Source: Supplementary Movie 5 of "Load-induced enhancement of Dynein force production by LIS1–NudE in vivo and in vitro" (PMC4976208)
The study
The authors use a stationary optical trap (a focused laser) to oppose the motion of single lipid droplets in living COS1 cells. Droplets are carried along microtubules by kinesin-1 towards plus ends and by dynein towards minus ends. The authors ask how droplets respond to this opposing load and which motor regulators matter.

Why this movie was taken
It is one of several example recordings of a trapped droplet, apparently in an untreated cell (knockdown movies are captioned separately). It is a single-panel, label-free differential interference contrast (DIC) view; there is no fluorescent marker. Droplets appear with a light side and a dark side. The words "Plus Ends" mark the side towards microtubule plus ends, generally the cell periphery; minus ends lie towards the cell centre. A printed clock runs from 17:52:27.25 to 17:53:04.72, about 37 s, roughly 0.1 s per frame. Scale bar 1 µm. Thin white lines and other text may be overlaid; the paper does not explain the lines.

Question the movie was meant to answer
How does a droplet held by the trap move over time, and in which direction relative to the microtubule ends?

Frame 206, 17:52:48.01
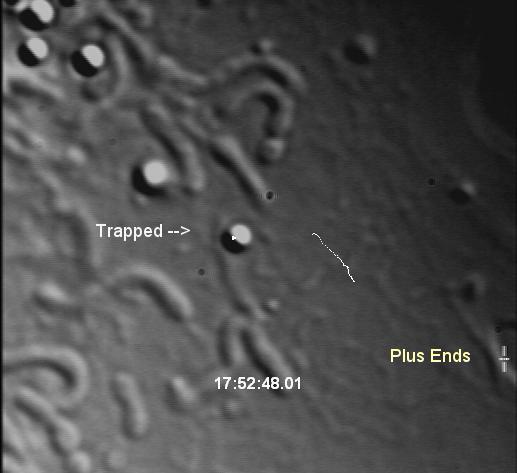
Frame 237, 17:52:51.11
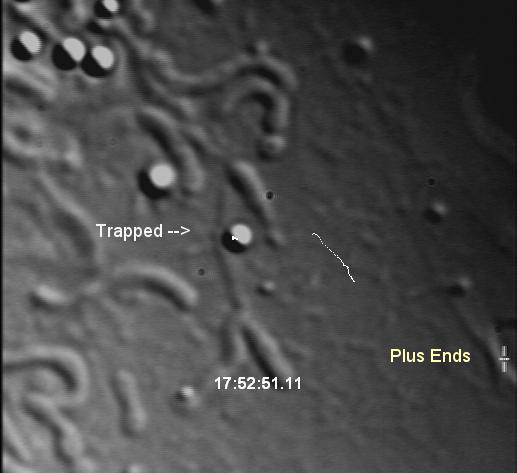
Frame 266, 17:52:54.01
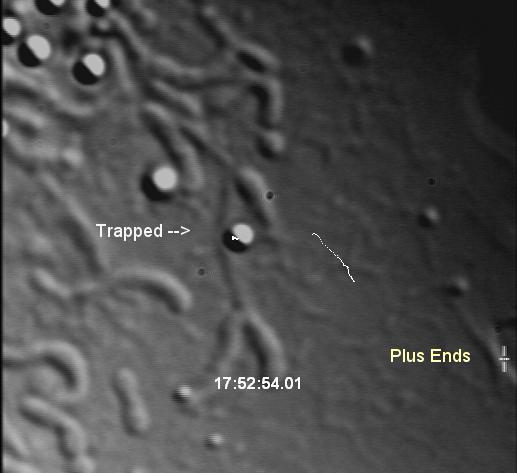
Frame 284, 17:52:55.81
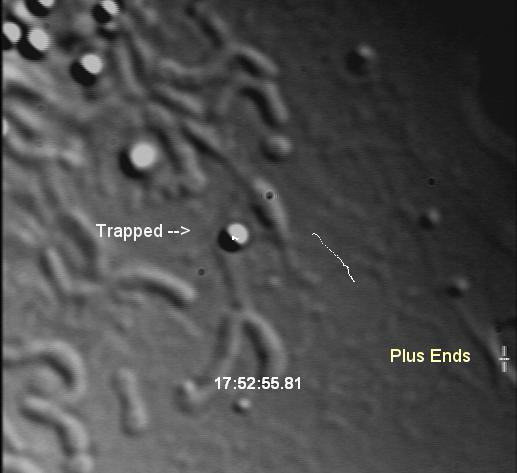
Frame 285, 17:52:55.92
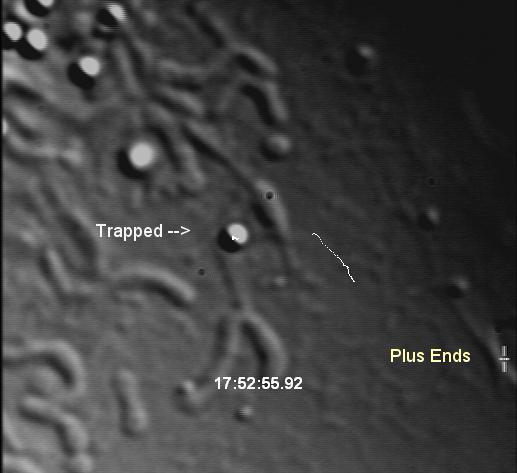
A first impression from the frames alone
The plus-end displacement and its release line up with the passage of a mitochondrion beside the trap. The droplet is quiet for about 17 s. Its first excursions begin around 47.0 as the rod-shaped mitochondrion's tip closes in. It moves to the plus-end side at 47.6-48.0 while that mitochondrion advances, and stays there while the mitochondrion lies alongside, very close in projection. It snaps back at about 54.1, close to when the mitochondrion, which had stopped, resumes its outward advance. The notes favour a kinesin-1 hold of about 6 s, much longer than typical single-motor stalls. Contact, hydrodynamic drag or a transient droplet-mitochondrion tether is an alternative that could hold a small offset and then release abruptly. This matters because such events could be scored as motor stalls in living cells.

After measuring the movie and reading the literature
Droplet's trapped pull coincides with passing mitochondrion
In one recording a fat droplet held by a laser moved about 0.15 micron off centre for about six seconds and snapped back while a mitochondrion slid past, but timing and direction fit an ordinary motor pull better than the mitochondrion dragging it, and the cause was not tested.

What could not be tested comes first. With one hold, one passage, no force record, no labels and no knockdown in this movie, the cause of the displacement cannot be settled. What follows is what the pixels allow.

The hold is real. In 1 of 1 plus-end event, the trapped droplet left its baseline over frames 203-206, stayed 4-6 pixels (about 0.15 micron, scale inferred) off centre for 6.4 s, and fell back in one frame. Drift and duplicated frames are excluded.

The link to the mitochondrion is loose. Its fast advance was ending when the droplet stepped, and the two edges were still about 0.5 micron apart. It had resumed moving 0.5-1.2 s before the droplet released. The droplet moved nearly sideways, towards the mitochondrial side, not along its path. That speaks against push and drag. A tether has roughly the right sign, but no link or recoil was seen.

Two measurements go against a simple motor reading. Release came at a local minimum of the gap. Measured from the fixed trap centre, the mitochondrion did come closer just before release, though it had been equally near at frames 225-230 without effect. Also, a thin strand beside the droplet sprang back with it at release, beyond all ordinary fluctuations at 3 of 5 heights and not explained by the droplet's halo. It lagged the droplet by about a frame, so it looks like something being pulled rather than pulling, and in the later minus event it moved the other way. The hold also lies off the droplet's earlier track and is longer than the average plus-end hold.

Still, nothing here needs a new cause. Wild-type plus-end holds exceed 4 s in 17-35% of attempts, with a tail to about 14 s, and published traces show the same rise, hold and detachment. The same droplet made a minus-end hold and escaped. Movie 4 has one minus-end hold with abrupt release in bare cytoplasm; it shows that a neighbour is not required for a minus hold, and is only indirect for plus holds. Across 5 other movies, none gave a comparable passage, and 2 could not be tracked.

The paper anticipates the general concern: its Methods keep only droplets "uninterrupted by other organelles". I found no plot of this recording; the likeliest candidate, Supplementary Fig. 1d, does not match.

Verdict: hold confirmed, tight time-lock not confirmed, mitochondrial cause not supported. An ordinary failed plus-end attempt is most likely, about 70%. Organelle coupling remains possible for this single event.

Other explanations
1. Mitochondrion pushes, about 2%: it lies upper right and would push away; the droplet moved towards that side before apparent contact.
2. Hydrodynamic or viscoelastic drag, about 3%: the offset persisted while the mitochondrion was near still (235-255) and ended in one frame.
3. Droplet-mitochondrion tether, about 8%: pull has roughly the right sign and release followed renewed mitochondrial motion, but a link across about 0.5 micron was not seen and there was no recoil; a stiff mitochondrion could hide recoil.
4. Thin strand drives the droplet, about 8%: SEEN, it shifts with the droplet at release beyond null and halo controls at 3 of 5 heights. Frame by frame it lags: the droplet steps at 203 and the strand at 204-206; the droplet is back at 267 and the strand by 268. This fits a follower bent by the droplet or a shared flexible track. In the 290-304 event it moved the opposite way. Coupling is supported in one event; driving is not.
5. Other or unresolved, about 9%.
Separate, about the ending only: collision dislodged the motors, about 10-15%. For: gap shrank just before release. Against: equal nearness at 225-230 released nothing. Compatible with the motor explanation.
6. Drift, duplicated frames or tracking artefact: excluded.

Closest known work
PMC4976208 (source, opened) is nearest: same assay, holds, detachments, plus-end tail and organelle-interruption exclusion. What is left: one unreported coincidence with a mitochondrial passage and one strand that recoils with the droplet, neither with a shown cause. PMC6335402 (opened, passages): follow-up with the same trap assay; those passages do not treat organelle passage as false stalls. PMC4809892 (opened, passages): tweezers used to test organelle tethers, organelles colliding and separating; no motor stalls in the passages read. PMC7769837, PMC10582609 (search abstracts only, not opened): transient droplet-mitochondrion contacts.

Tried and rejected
Drift, duplicates and overlay bias: rejected. First gap measure latched onto the wrong network component, replaced and then repeated against the fixed trap centre. Strand values at y=292, and at y=284 at onset, had mis-locks and are not used; the halo explanation of the strand shift was tested and rejected, withdrawing my earlier caution. Supp. Fig. 1d as a plot of this movie: rejected. Movies 3 and 13: tracking failed or partial, so no evidence of absence. Movie 6: small excursions before escape. Movie 8: large excursion at about 227-250 returning over several frames, not a snap, then escape; organelle surroundings only sampled. No correlation significance is claimed from one passage and one hold.

